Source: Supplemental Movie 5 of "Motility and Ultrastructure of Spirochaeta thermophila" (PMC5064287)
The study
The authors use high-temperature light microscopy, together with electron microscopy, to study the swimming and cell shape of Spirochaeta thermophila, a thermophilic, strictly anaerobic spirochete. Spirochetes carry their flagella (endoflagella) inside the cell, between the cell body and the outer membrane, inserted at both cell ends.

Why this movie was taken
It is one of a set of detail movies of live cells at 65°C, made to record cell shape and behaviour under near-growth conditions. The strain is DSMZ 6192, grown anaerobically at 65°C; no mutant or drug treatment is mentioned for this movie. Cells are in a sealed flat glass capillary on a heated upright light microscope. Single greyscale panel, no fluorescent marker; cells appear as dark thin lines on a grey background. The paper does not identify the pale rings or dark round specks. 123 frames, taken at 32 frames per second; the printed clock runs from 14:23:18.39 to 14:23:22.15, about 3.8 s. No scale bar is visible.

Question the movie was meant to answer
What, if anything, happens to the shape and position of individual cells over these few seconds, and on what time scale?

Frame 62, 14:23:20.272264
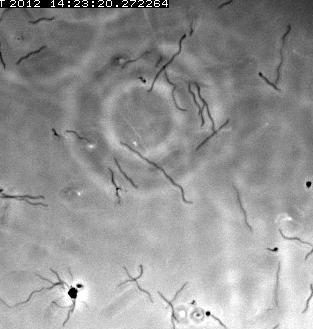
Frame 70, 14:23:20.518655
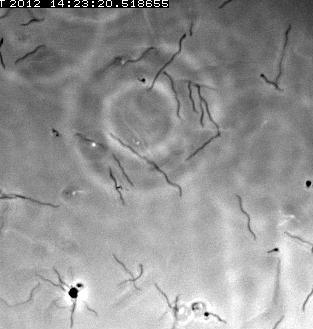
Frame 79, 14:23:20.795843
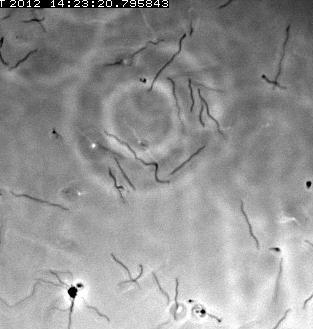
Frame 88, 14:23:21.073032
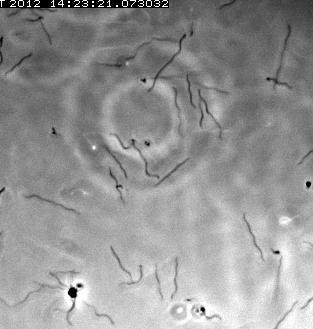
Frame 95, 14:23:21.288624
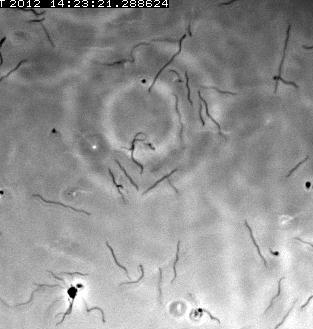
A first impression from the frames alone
The fold leaves the long cell on an axis roughly perpendicular to its original path: buckling as a turn. Seen: the cell approaches along an upper-left to lower-right axis (62-74). After unfolding it lies lower-left to upper-right and its lower-left end advances past the straight neighbour (116-123). That end appears to be the former rear, which would make this a turn combined with a change of leading end. The notes describe the fold but not the reorientation. Established: flexing is regarded as a reorienting behaviour in spirochetes, and buckling of the flagellar hook turns some externally flagellated bacteria. Inference: whole-body buckling could serve as a large-angle turn for a long cell that otherwise mostly runs along its axis. One event cannot show function, and end identity is weakest while the cell is wound.

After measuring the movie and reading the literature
Long spirochete folds double, unfolds about ninety degrees away
In one long swimming bacterium, the front stopped while the rear kept coming, the body folded like a hairpin, and it opened lying about ninety degrees from its old line, probably with its old rear end in front.

What is missing comes first. This is one fold in one cell in one recording: the paper's five movies match into a single file, so there is no independent repeat. Motor rotation cannot be seen, the depth of neighbouring cells cannot be read, and the movie ends just as the cell starts to move off.

The event itself is real. A long cell, about 94 px along its contour, swims to the upper left with both ends moving at 57-66 px/s. In frames 74-86 its front stands still while the rear still advances at 39 px/s and the body bends coarsely. Over the next 11 frames the front moves backwards and the rear forwards, each at about 80 px/s. By frame 99 the ends are 7 px apart and the cell is a hairpin. One arm then lengthens from about 50 to 78 px and the other shortens from about 43 to 23 px, and the hairpin opens near frame 117.

The first reader's claim about the axis holds. The body axis was 135-141 degrees just before the fold and is 226-229 degrees after it, taking the lower-left end as the front. The same cell had drifted only about 27 degrees in the preceding 2.0 s. Contour length agrees before and after. The lower-left end is probably the old rear, on arm lengths and tip jumps.

The claim about a turn is weaker. The new leading tip moved towards about 189 degrees, only about 50 degrees from the old heading, while the centroid moved 6 px towards 227 degrees in the last six frames. The body is still kinked at the end. The new axis is shown; the new course is not.

The best reading is a reversal whose two ends were out of step. The order of end movements is measured; the cause is inferred, and the front could have been dragged back passively. Reviewed spirochete models require synchronised poles, and cyanobacterial filaments buckle when their ends reverse independently. Contact is the chief rival: one cell lies beside the bend and another filament about 15 px from the stalled front.

That folding serves turning is not supported beyond this cell. A sampled scan found no second clean hairpin; one smaller end-hook, confounded by a crossing cell, changed the axis by only about 20-25 degrees by eye, and another cell curved without folding.

The paper reports 180 degree flexing in about 200 ms in this movie. The order of the ends and the exit axis are the additions.

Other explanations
1. Collision or entanglement, about 25%. The end-on cell at (145,143) appears near frame 76, as the fold begins, 7-15 px from the body, and appears linked to the bend at frames 91-92. Against: the front had stopped by frame 74, about 40 px away from it, and the two cells later separate. Depth cannot be read.
2. Obstruction or sticking of the front, about 15%. For: the front is nearly still for 12 frames, and another filament lies about 15 px from it in frames 72-90. Against: no contact is resolved and the front later moves at full speed.
3. Ordinary flexing with a chance exit angle, about 10% as a separate account; it overlaps with the best explanation and one event cannot separate them.
4. Departing filament is another cell, about 3%. Against: length and continuity.
Separate question: ends swapped during overlap (frames 99-102), so the old front leads, about 20%. Against: arm lengths and tip jumps.

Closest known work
Nearest opened: PMC5064287 (source): the same movie's 180 deg flexing; no reorientation analysis.
PMC7225975 (review, opened): poles must rotate oppositely and reverse in synchrony; symmetric Leptospira shapes pause swimming, which may resume or turn by 180 deg; also cites 90 degree hook-buckling turns in Vibrio. Differs: no whole-body hairpin exit in the passages read.
PMC12286601 (opened): long gliding cyanobacterial filaments lose coordination at reversal, buckle, and one end reverses independently. Same sequence; differs in being multicellular, surface gliding and much larger.
PMC7434897 (opened): Leptospira back-and-forth reversal; no folded turn in the passages read.
PMC11178357: search result only. PMC3771095: could not be opened. Canale-Parola 1978, cited by the source for flexing, was not readable here, so older reports of flexing turns are not excluded.
Left as new: the measured order of the two ends, the arm lengths and the exit axis, in one cell.

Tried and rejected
- Independent repeats in the other movies: none, they match into one recording.
- Other folds in Movie 1: panels sampled every 12-17 frames over most of the field, candidates at 2-4 frame steps. Most loops were crossing, tethered or tangled cells. This is a look by eye, not a census, and was not tested for how many folds it misses. Turn angle against cell length could not be plotted.
- The end-hook event's 20-25 deg and the unfolded gentle turn at upper right (frames 320-354) were judged by eye, not traced.
- A 90 deg change of swimming direction, as opposed to body axis: not upheld; tip path about 50 deg, recording ends too soon.
- Departing filament being another cell: rejected on length and continuity.
- No scale for this movie, so speeds stay in pixels.

